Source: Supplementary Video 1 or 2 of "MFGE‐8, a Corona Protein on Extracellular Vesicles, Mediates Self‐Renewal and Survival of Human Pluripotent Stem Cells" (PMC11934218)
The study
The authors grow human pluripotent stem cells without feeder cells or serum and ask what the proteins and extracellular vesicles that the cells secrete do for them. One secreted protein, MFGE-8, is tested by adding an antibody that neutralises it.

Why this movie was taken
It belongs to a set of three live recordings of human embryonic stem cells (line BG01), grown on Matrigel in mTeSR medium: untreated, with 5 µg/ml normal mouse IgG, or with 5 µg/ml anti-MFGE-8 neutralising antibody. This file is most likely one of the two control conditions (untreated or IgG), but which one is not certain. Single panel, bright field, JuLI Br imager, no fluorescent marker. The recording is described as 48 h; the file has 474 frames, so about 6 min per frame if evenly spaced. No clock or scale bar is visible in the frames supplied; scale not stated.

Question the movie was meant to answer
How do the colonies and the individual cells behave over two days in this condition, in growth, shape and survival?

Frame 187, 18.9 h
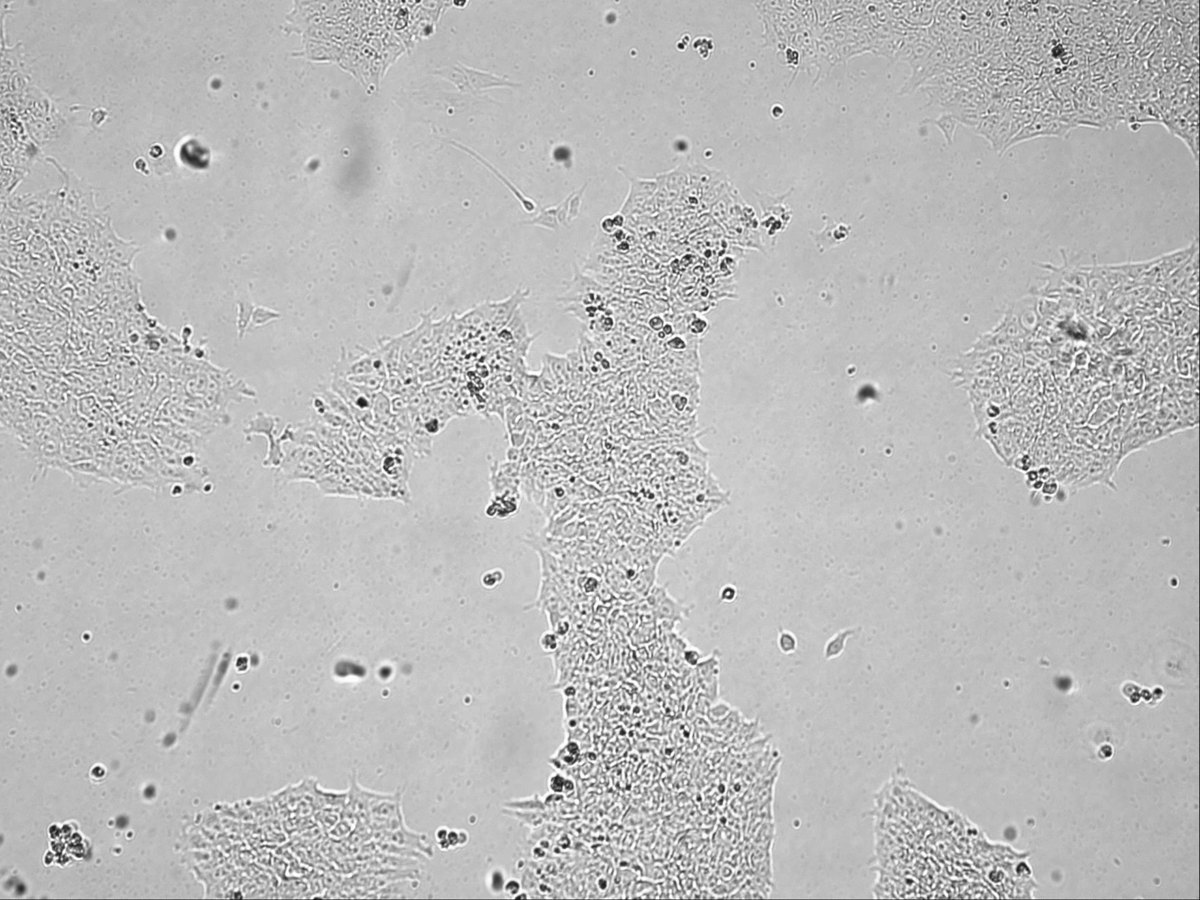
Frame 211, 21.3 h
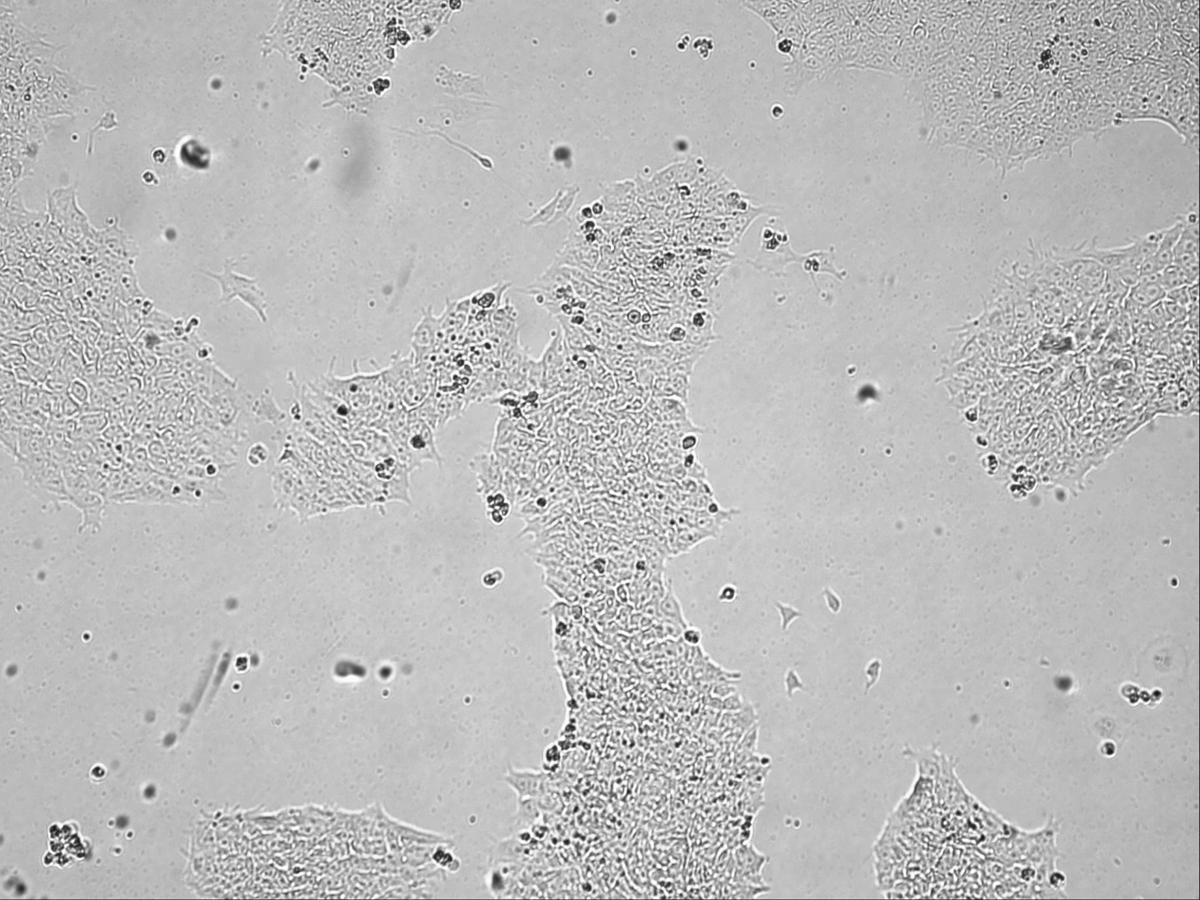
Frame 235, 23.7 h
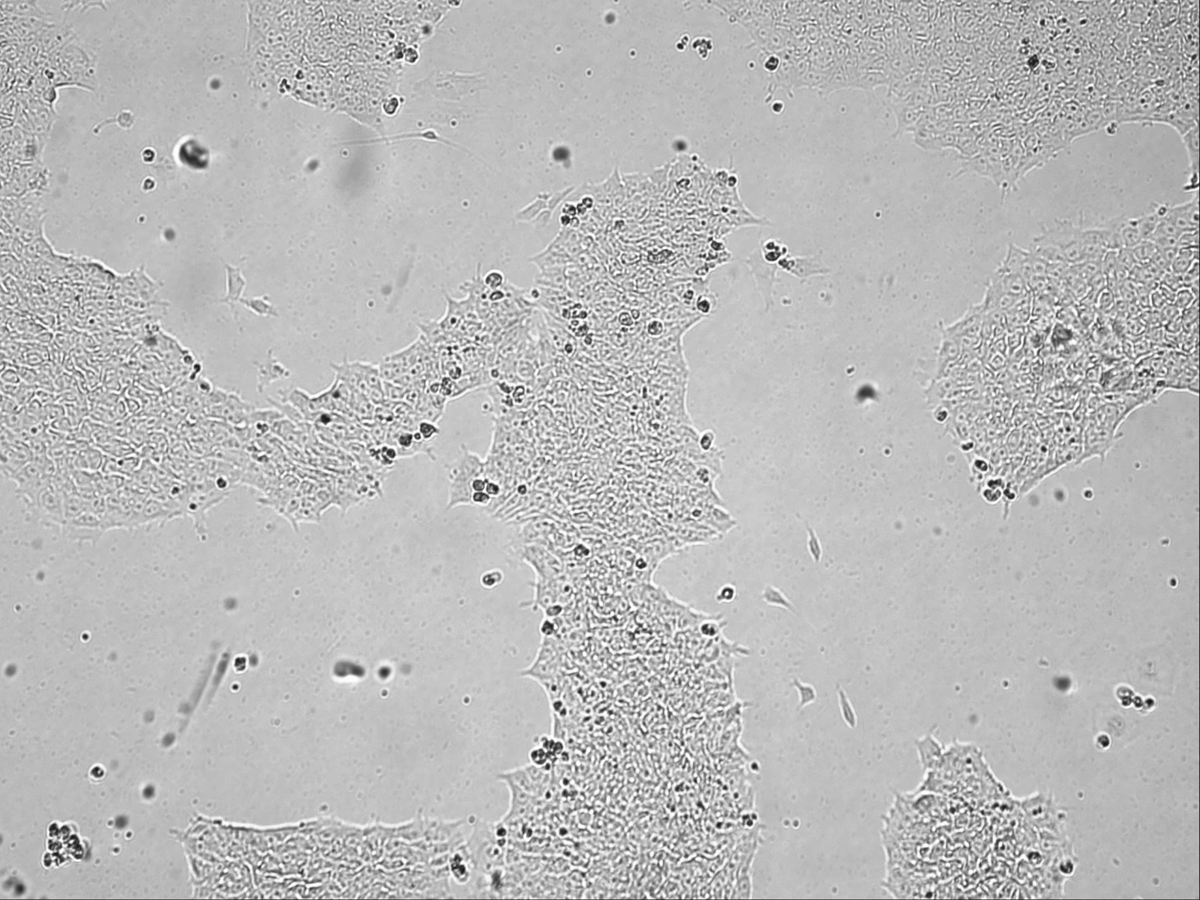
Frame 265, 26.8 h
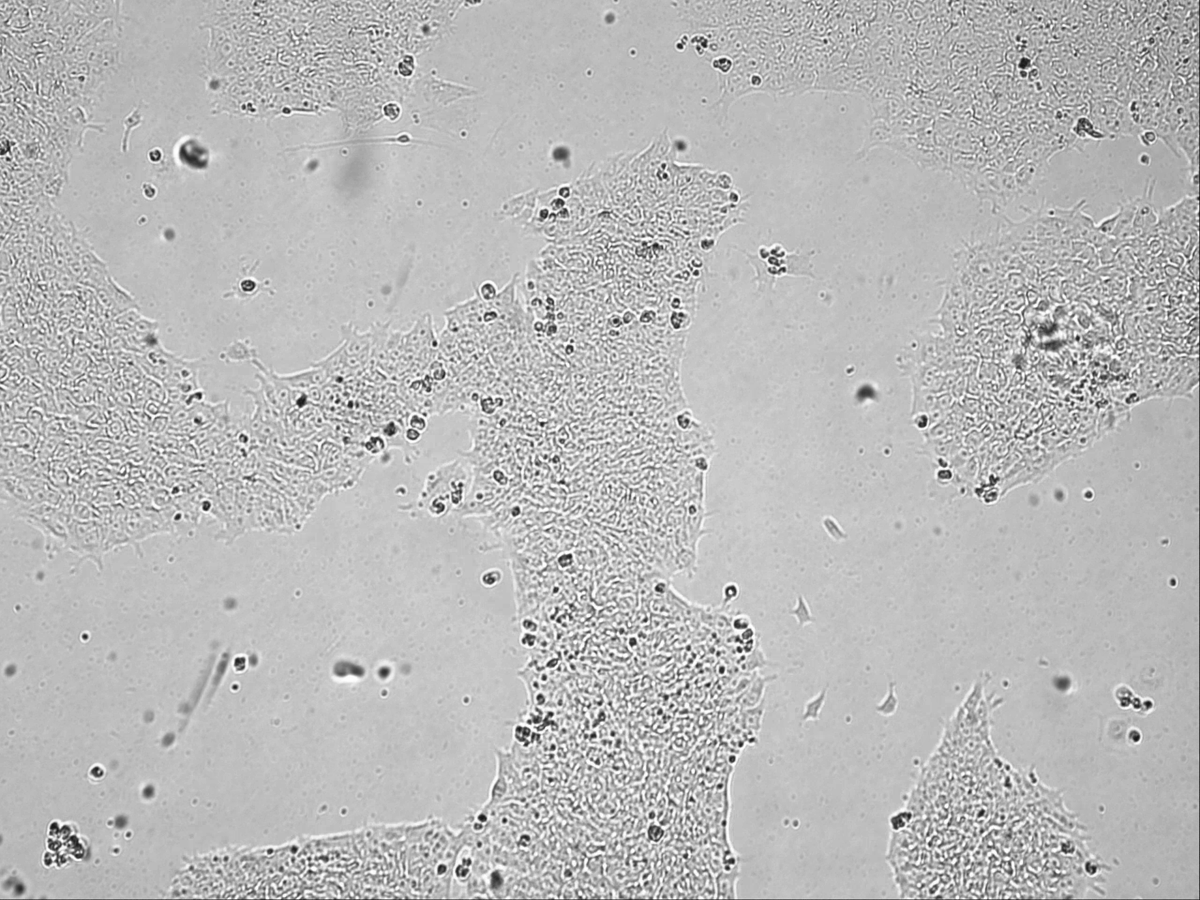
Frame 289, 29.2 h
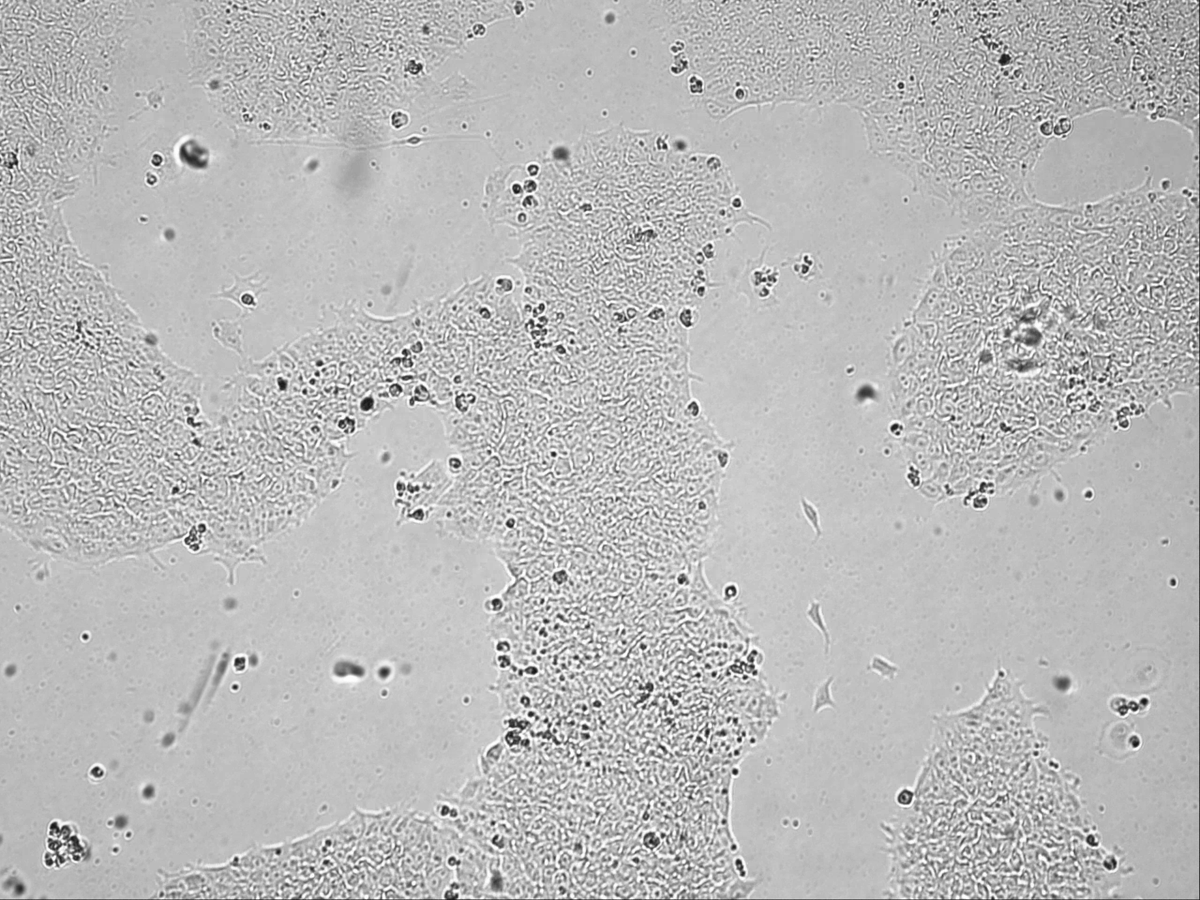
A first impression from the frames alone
The culture expands faster as it fills, at a pace that leaves little room for death or slow cycling. Seen: covered area (my estimates) goes from about 27% to 32% in the first 9.7 h, 40% by 19 h, 54% by 27 h, 76% by 34 h and 95% by 41 h. The relative expansion rate therefore roughly doubles or more between the first 10 h and 27-34 h, then falls as space runs out. From 19 to 41 h the area grows about 2.4-fold, a doubling near 18 h, while the central mosaic spacing hardly changes. Known: human embryonic stem cells have a short cycle, but net culture doubling is usually slower, especially with visible death. Inference: either cells divide close to their limit, or edge flattening and inflow from outside the field supply much of the area. A rate rising with density would also fit cells conditioning their medium with secreted factors, which is the theme of the study. Recovery from passaging or loss of a plating inhibitor could give the same curve.

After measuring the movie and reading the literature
Stem cell sheet spreads faster before filling
In one recording, probably a control, the area covered by human embryonic stem cells grows at an increasing relative rate until about 32 hours, but cells were not counted, so the curve cannot tell faster division from spreading or inflow.

Cell number could not be measured, so the central question, division or spreading, stays open. What is seen is an area curve in one field. Human embryonic stem cell colonies here cover the dish at an increasing relative rate until space runs out: 24% at the start, 30% at 10 h, 40% at 20 h, 51% at 27 h, 75% at 34 h and 95% near 42 h. The rate climbs from 0.019 to 0.052 per hour, then falls, at three of three thresholds. The edge itself moves about five times faster, so a longer perimeter is not the reason. The clock is soft: the file holds 79 images, each repeated six times.

A steady rise is seen in one of three movies. The other control-like movie slows, stalls near 22-27 h, then speeds up; the antibody-like one is fastest at the start. Conditioning by density would predict a rate that follows cover, and two of three movies do not.

The reading that little room is left for death or slow cycling is not supported. A 17-18 h average doubling is ordinary: 16.3-17.5 h is published for hESC colonies. Only the peak, near 13 h, exceeds it. The movie full of dying cells, probably the antibody condition, gained area faster than either control-like movie in its first 10 h, 0.056 per hour. The paper reports less S-phase labelling and far more death there, but at two days, and the two control-like movies themselves differ almost two-fold early, so this is a warning about area, not proof.

Evidence against my own reading matters. In five fixed boxes of the main movie, none coarsened between 19 and 34 h and two became finer, and ridge length stayed within about 5%. Interior flattening is therefore not shown during the acceleration. Thin wide cells are seen at one front examined closely, and coarsening of the lower centre and of the second control-like sheet comes mostly later. These texture measures work near the resolution limit.

A shared disturbance may shape the curves: both control-like movies dim at the same file frames, around the stall. Its cause is unknown. Inflow is unlikely early, since one off-border group and one island also speed up, but late motion was untrackable.

The passages read do not plot area; Figs 1 and 4 were viewed, Fig S3a was not. Area growth of hESC colonies over 48 h is an established readout. This is an ordinary growth curve.

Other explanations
1. Clock-linked recovery after handling, feeding or a light/temperature change (about 20%). For: main and s003 share brightness dips at the same file frames (about 160-178, 220-250, from 448); s003 stalls at 0.43-0.44 cover over f220-262, then reaches 0.048/h at 34 h; main peaks at 32 h. The paper replaces medium every 24 h. Against: main does not stall and accelerates from the start; no feed is stated for the recordings; s001 shows only weak dips. Cause of the dips untested.

2. Inflow from outside the field as a major part (about 12%). Against, early: the central group of colonies off the border (1 group in main) gains about 0.015/h (f4-52), then 0.030/h (f52-124); 1 island in s003 gains about 0.024/h (f148-220), about 0 (f220-268), about 0.04/h (f292-316) (areas; rates my arithmetic, merging may add a little). Cover from 0.5 to 34 h grows 2.5-fold in the border strip, 3.9-fold in the next, 3.0-fold in the centre. Late inflow untestable.

3. Faster division, near the limit with little death (about 8%). For: flat interior texture with rising area would fit it if density really is constant. Against: the average doubling is ordinary. Dark bodies rise from 192 to 790, but these are debris counts, not a death rate. Not directly tested.

4. Density-driven conditioning by secreted factors (about 5%). For: rate rises with cover in 1 of 3 movies; added EVs or soluble factors raise EdU in the paper (Fig 1h,j). Against: 2 of 3 movies do not follow it. s003 falls 0.034, 0.029, 0.016/h between 0.21 and 0.45 cover, then rises; s001 is fastest at low cover.

5. Segmentation artefact (<3%): ranking holds at 3 of 3 thresholds, outlines look right.

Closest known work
Nearest: PMC4743914 (opened by passages): area curves of hESC colonies in 48 h videos; initial contraction, then steady growth in healthy colonies; spreading on Matrigel linked to health. Same: area as growth readout. Differs: separate colonies, no closure of a sheet.

PMC6814789 (opened by passages): hESC colony growth as stochastic exponential, doubling 16.3-17.5 h, lag after plating, larger founding groups faster. Same: the doubling time. Differs: cell counts, low density.

PMC12236597 (opened by passages): daily confluence of iPSC wells in mTeSR1 fitted with a logistic curve. Same: confluence as proxy. Differs: daily sampling.

Abstract only: PMC4110749 (hESC bottlenecks, density and movement), PMC4585749 (distinct colony edges), PMC8915856 (mouse ESC cycle re-entry after medium change).

Left as new: only the 37-min shape of the curve in this field, and the late front speed-up in 2 of 2 control-like movies.

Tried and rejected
Block-matching flow for inflow and divergence: correlation about 0.13. First segmentation threshold too low. Two segmentation runs returned nothing and were redone (results 16, 17). Spectral wavelength: dominated by 6 px line width, though it rises in s001 (6.9 to 9.5 px) and at s003's right side (6.0 to 7.9), so it can detect gross coarsening. First ridge measure in main: mask covered only 1-14% of the field, not relied on. Debris registration for drift: patches were invaded by cells or held moving objects, not interpreted. The paper was opened before measuring was complete. Dropped after checking: the claim that interior flattening is shown during the acceleration.

